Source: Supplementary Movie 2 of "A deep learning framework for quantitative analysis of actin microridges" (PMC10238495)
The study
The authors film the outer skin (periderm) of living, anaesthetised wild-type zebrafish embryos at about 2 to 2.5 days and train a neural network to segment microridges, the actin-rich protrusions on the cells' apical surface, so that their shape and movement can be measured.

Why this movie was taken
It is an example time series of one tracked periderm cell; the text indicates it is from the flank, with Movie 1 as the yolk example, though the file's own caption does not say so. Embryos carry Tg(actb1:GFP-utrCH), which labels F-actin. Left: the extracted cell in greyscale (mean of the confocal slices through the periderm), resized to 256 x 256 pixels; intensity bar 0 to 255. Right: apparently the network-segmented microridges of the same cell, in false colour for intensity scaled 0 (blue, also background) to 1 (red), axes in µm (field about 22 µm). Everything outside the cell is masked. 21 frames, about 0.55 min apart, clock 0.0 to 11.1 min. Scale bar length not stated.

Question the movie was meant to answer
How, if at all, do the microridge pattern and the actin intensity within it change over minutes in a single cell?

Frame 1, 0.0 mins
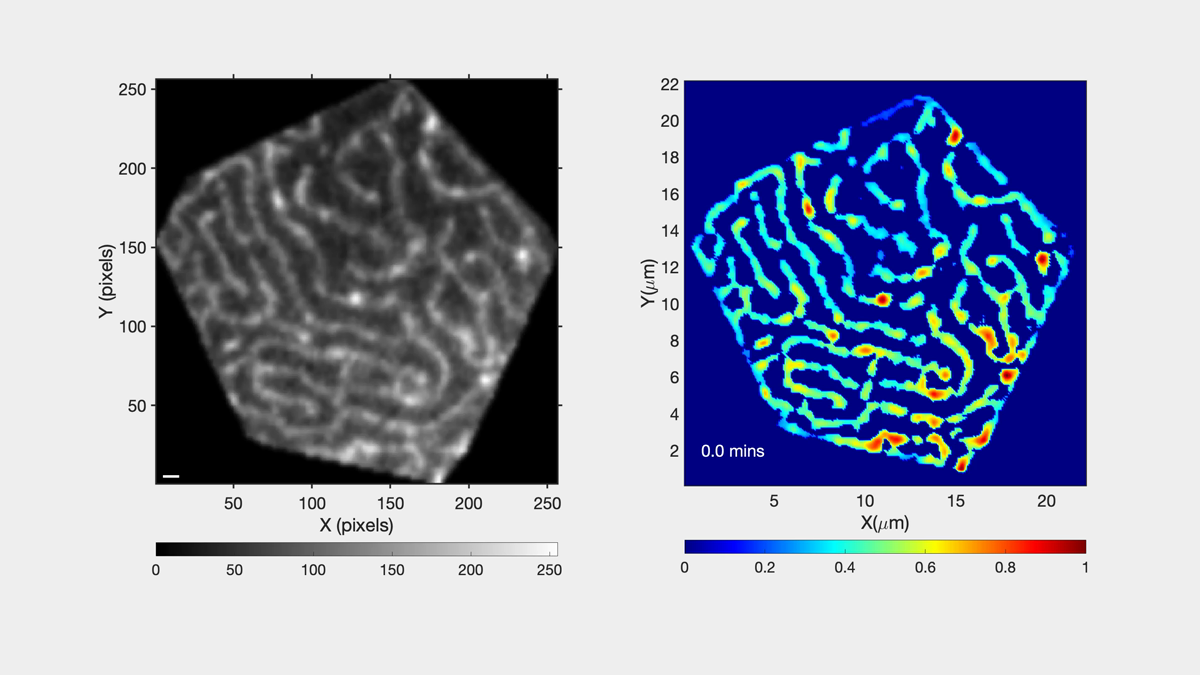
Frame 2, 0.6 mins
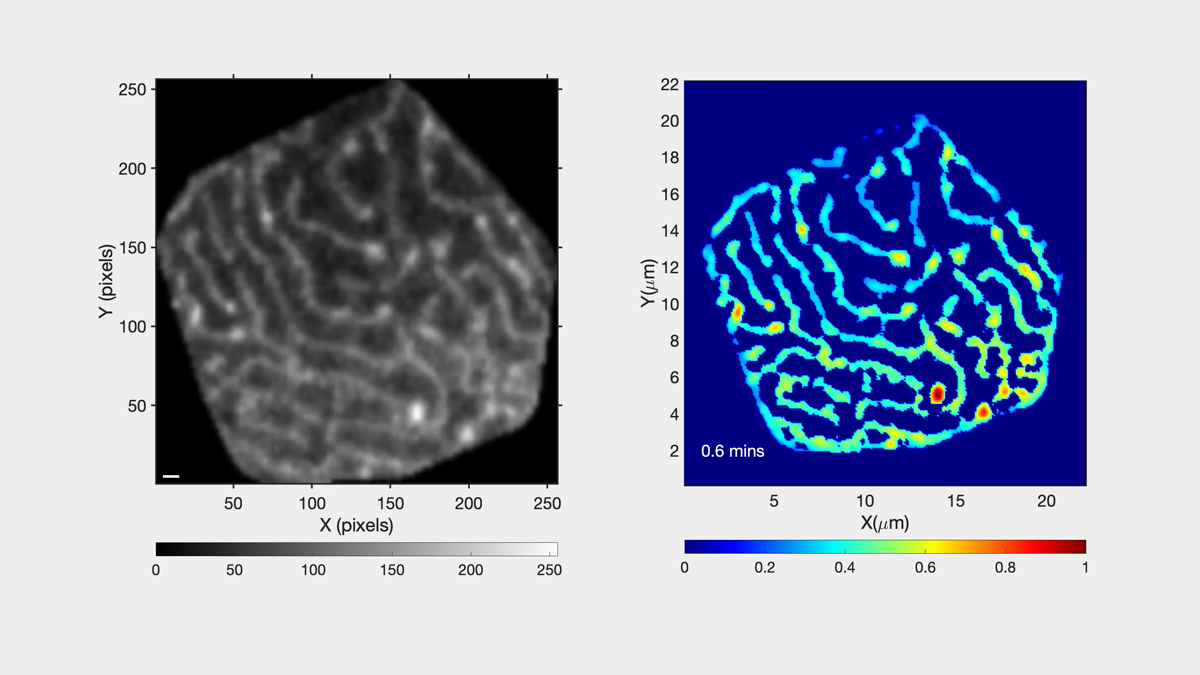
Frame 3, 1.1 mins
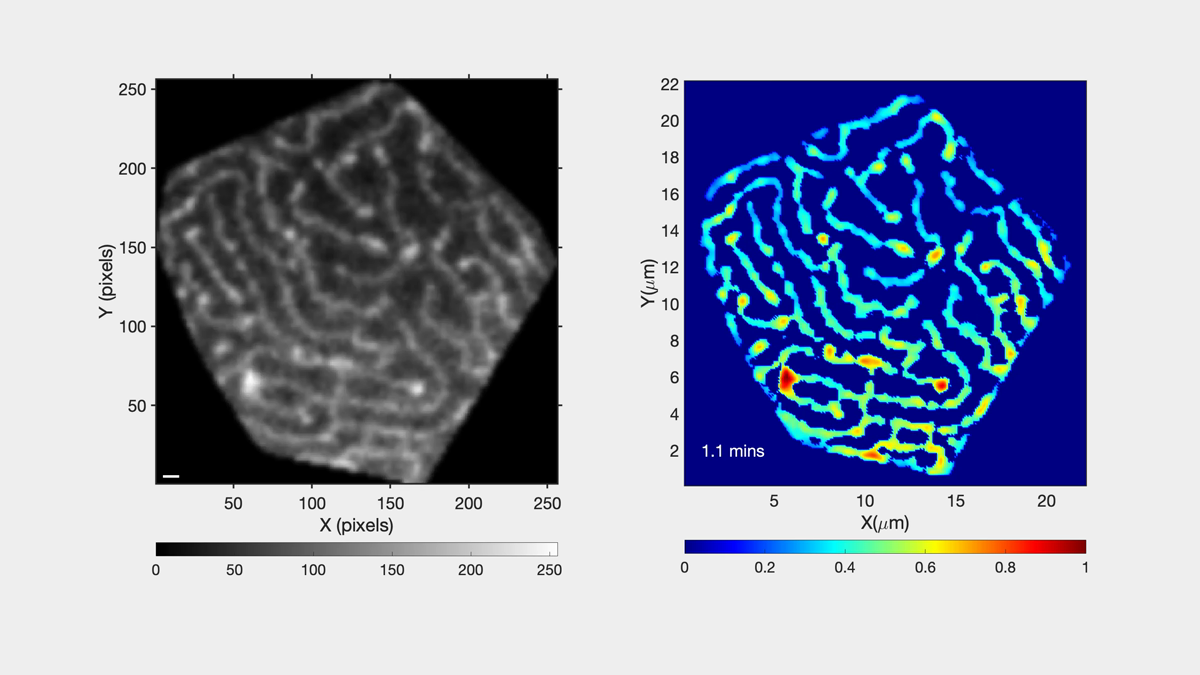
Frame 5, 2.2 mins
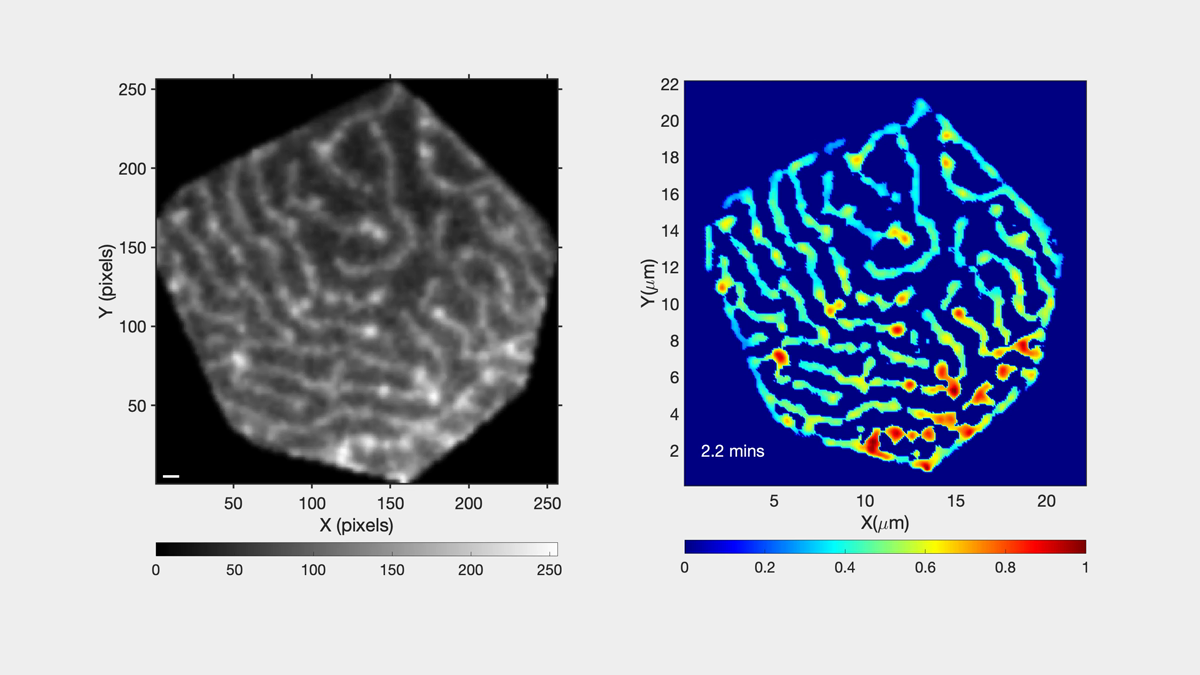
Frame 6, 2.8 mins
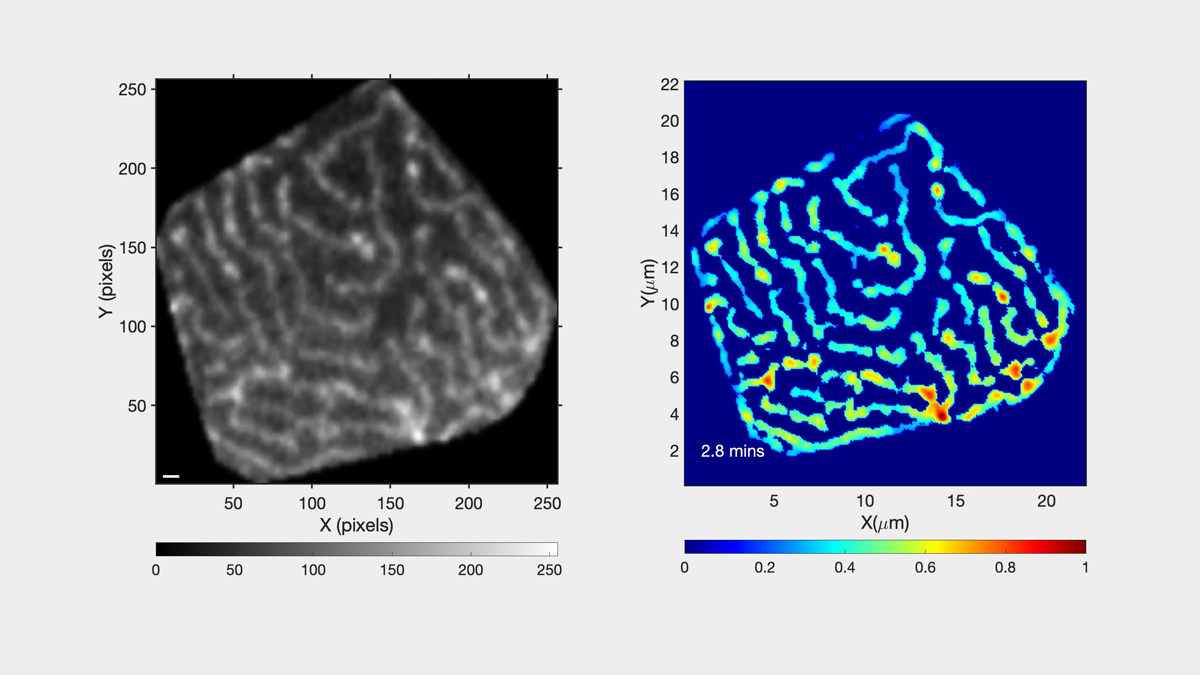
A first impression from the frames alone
An angular ridge pattern is remodelled into nested smooth arcs around one loop end. From the frames, in corrected order: at 5.6-7.8 min the rod and inner ridge meet at a sharp corner, and the inner ridge runs almost straight and diagonally to the hook's elbow. The rod then separates or is weakly linked and the hook breaks (8.9 to 0.0). Later the hook and inner ridge are curved (2.2-5.0), and by 6.1-6.7 U-shaped arcs lie concentrically around the open loop. Inference: breaking and rejoining may let ridges relieve sharp bends, so the pattern anneals around a defect-like loop end rather than fluctuating at random. The earlier notes record the individual breaks and joins but not this overall trend.

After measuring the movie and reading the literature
One skin ridge switches its junction and bends
With the movie's scrambled frames put back in order, one actin ridge on one fish skin cell loses its link to a sharp junction, bends and links to its neighbour higher up, but the surrounding ridges do not become smoother overall.

What could not be tested comes first. The first reader proposed that breaking and rejoining lets microridges relieve sharp bends, so the pattern anneals around a loop end. That needs many cells, blind scoring and blocked myosin or Arp2/3; none is available. The tests that could be run mostly went against it.

Two faults had to be removed. The frames are in text-sorted order, so the printed clock is wrong: the order 11, 14-21, 1-10, 12, 13 lifts the lowest neighbour similarity from 0.47 to 0.73 and beats 20,000 random orders. The reader's order is right. Each greyscale frame is also stretched differently, by up to about 18%, which I undid.

One event survives, in one ridge of one cell. Early on, an inner ridge runs straight to the hook's elbow and meets it at an acute angle. Its link to the elbow weakens, from ridge brightness to about a quarter to a third of it by corrected frames 11-14. A link to the loop's right limb, higher up, is strong from frame 15. The ridge bows: sagitta/chord goes from about 0 to 0.14, and its end turns from 30 degrees down to 15 degrees up. The old link stays above the dark background and the new one is briefly strong at frame 7, so a clean break is not shown and a sliding junction remains possible.

The wider claim fails. Concentricity in the named region has no trend (rho 0.02). Bending and sharp bends do not fall there or across the cell. The arc below bows more but its sharpest bend rises from 37 to 54 degrees per µm, and the inner ridge away from its corner also bends more sharply. Support comes from a fixed late-frame centre, which is partly circular, and one window that is the best of 82. In the one independent cell, 35 of 60 windows rise, with no trend in bending.

The best account is ordinary break-and-rejoin remodelling (about 75%); its cause is untested. The source paper reports merging and splitting and cites myosin-driven fission and fusion. Its six figures do not follow this event. Its Movie 4a appears to crop this very region, in the same scrambled sequence. The most relevant earlier paper could not be opened.

A practical by-product: Movies 1 and 2 are out of order, and Movie 4a looks so. Flow maps on the same clock may therefore pair non-consecutive frames; that step is inference.

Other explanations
1. Annealing that relieves bends around a loop end (about 8%). For: inner ridge bows, its corner-inclusive bend falls 59 to 42, late-centre score rises. Against: no free-centre trend (rho 0.02), no fall in regional or cell bending, sharper corner in the arc below, both-way drift in Movie 1.
2. Junction sliding along the limb without a break (about 12%). For: elbow link stays above the dark gap (0.44 against 0.03, t4-14). Against: it falls below the intact-ridge level while the upper link is mostly low (0.36).
3. Display artefact alone (under 3%). Stretch and wrong order are real, but the change survives correcting both.
4. Whole-cell deformation (about 2%). Neighbouring limbs do not bend in parallel by eye; not measured.
Selection of the most striking patch applies to all of these and cannot be removed with one cell.

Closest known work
Nearest opened: PMC10238495 (source). Same: merging and splitting of ridges in these cells, cluster-associated rearrangement; it cites ref 13 for myosin-driven fission and fusion and for parallel ridges by 96 hpf. Left as new: one junction followed from old to new link with its bending measured, a detail rather than a new phenomenon.
PMC4309568 (opened at passages): changing length and branching in live larvae; Arp2/3 dependence; says myosin II is dispensable for ridge length. No nested-arc trend in those passages.
van Loon et al. 2021 (probably ref 13, recalled title; attempted as PMC8351741): not available, unread, a lead only; may already show such events.
PMC7535935, PMC6704121, PMC4895443, PMC5507919: search openings only.

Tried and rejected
Best-centre concentricity: no trend. Fixed late centre: modest, depends on centre and radius, partly circular; null over the named box. Skeleton bending and sharp bends: no fall. First draft's "free for about 6 min" withdrawn after the link test showed gradual weakening. First panel geometry wrong, then corrected. Movie 3a order test weak (0.470 to 0.503). Much source text was read before ridge tracing.

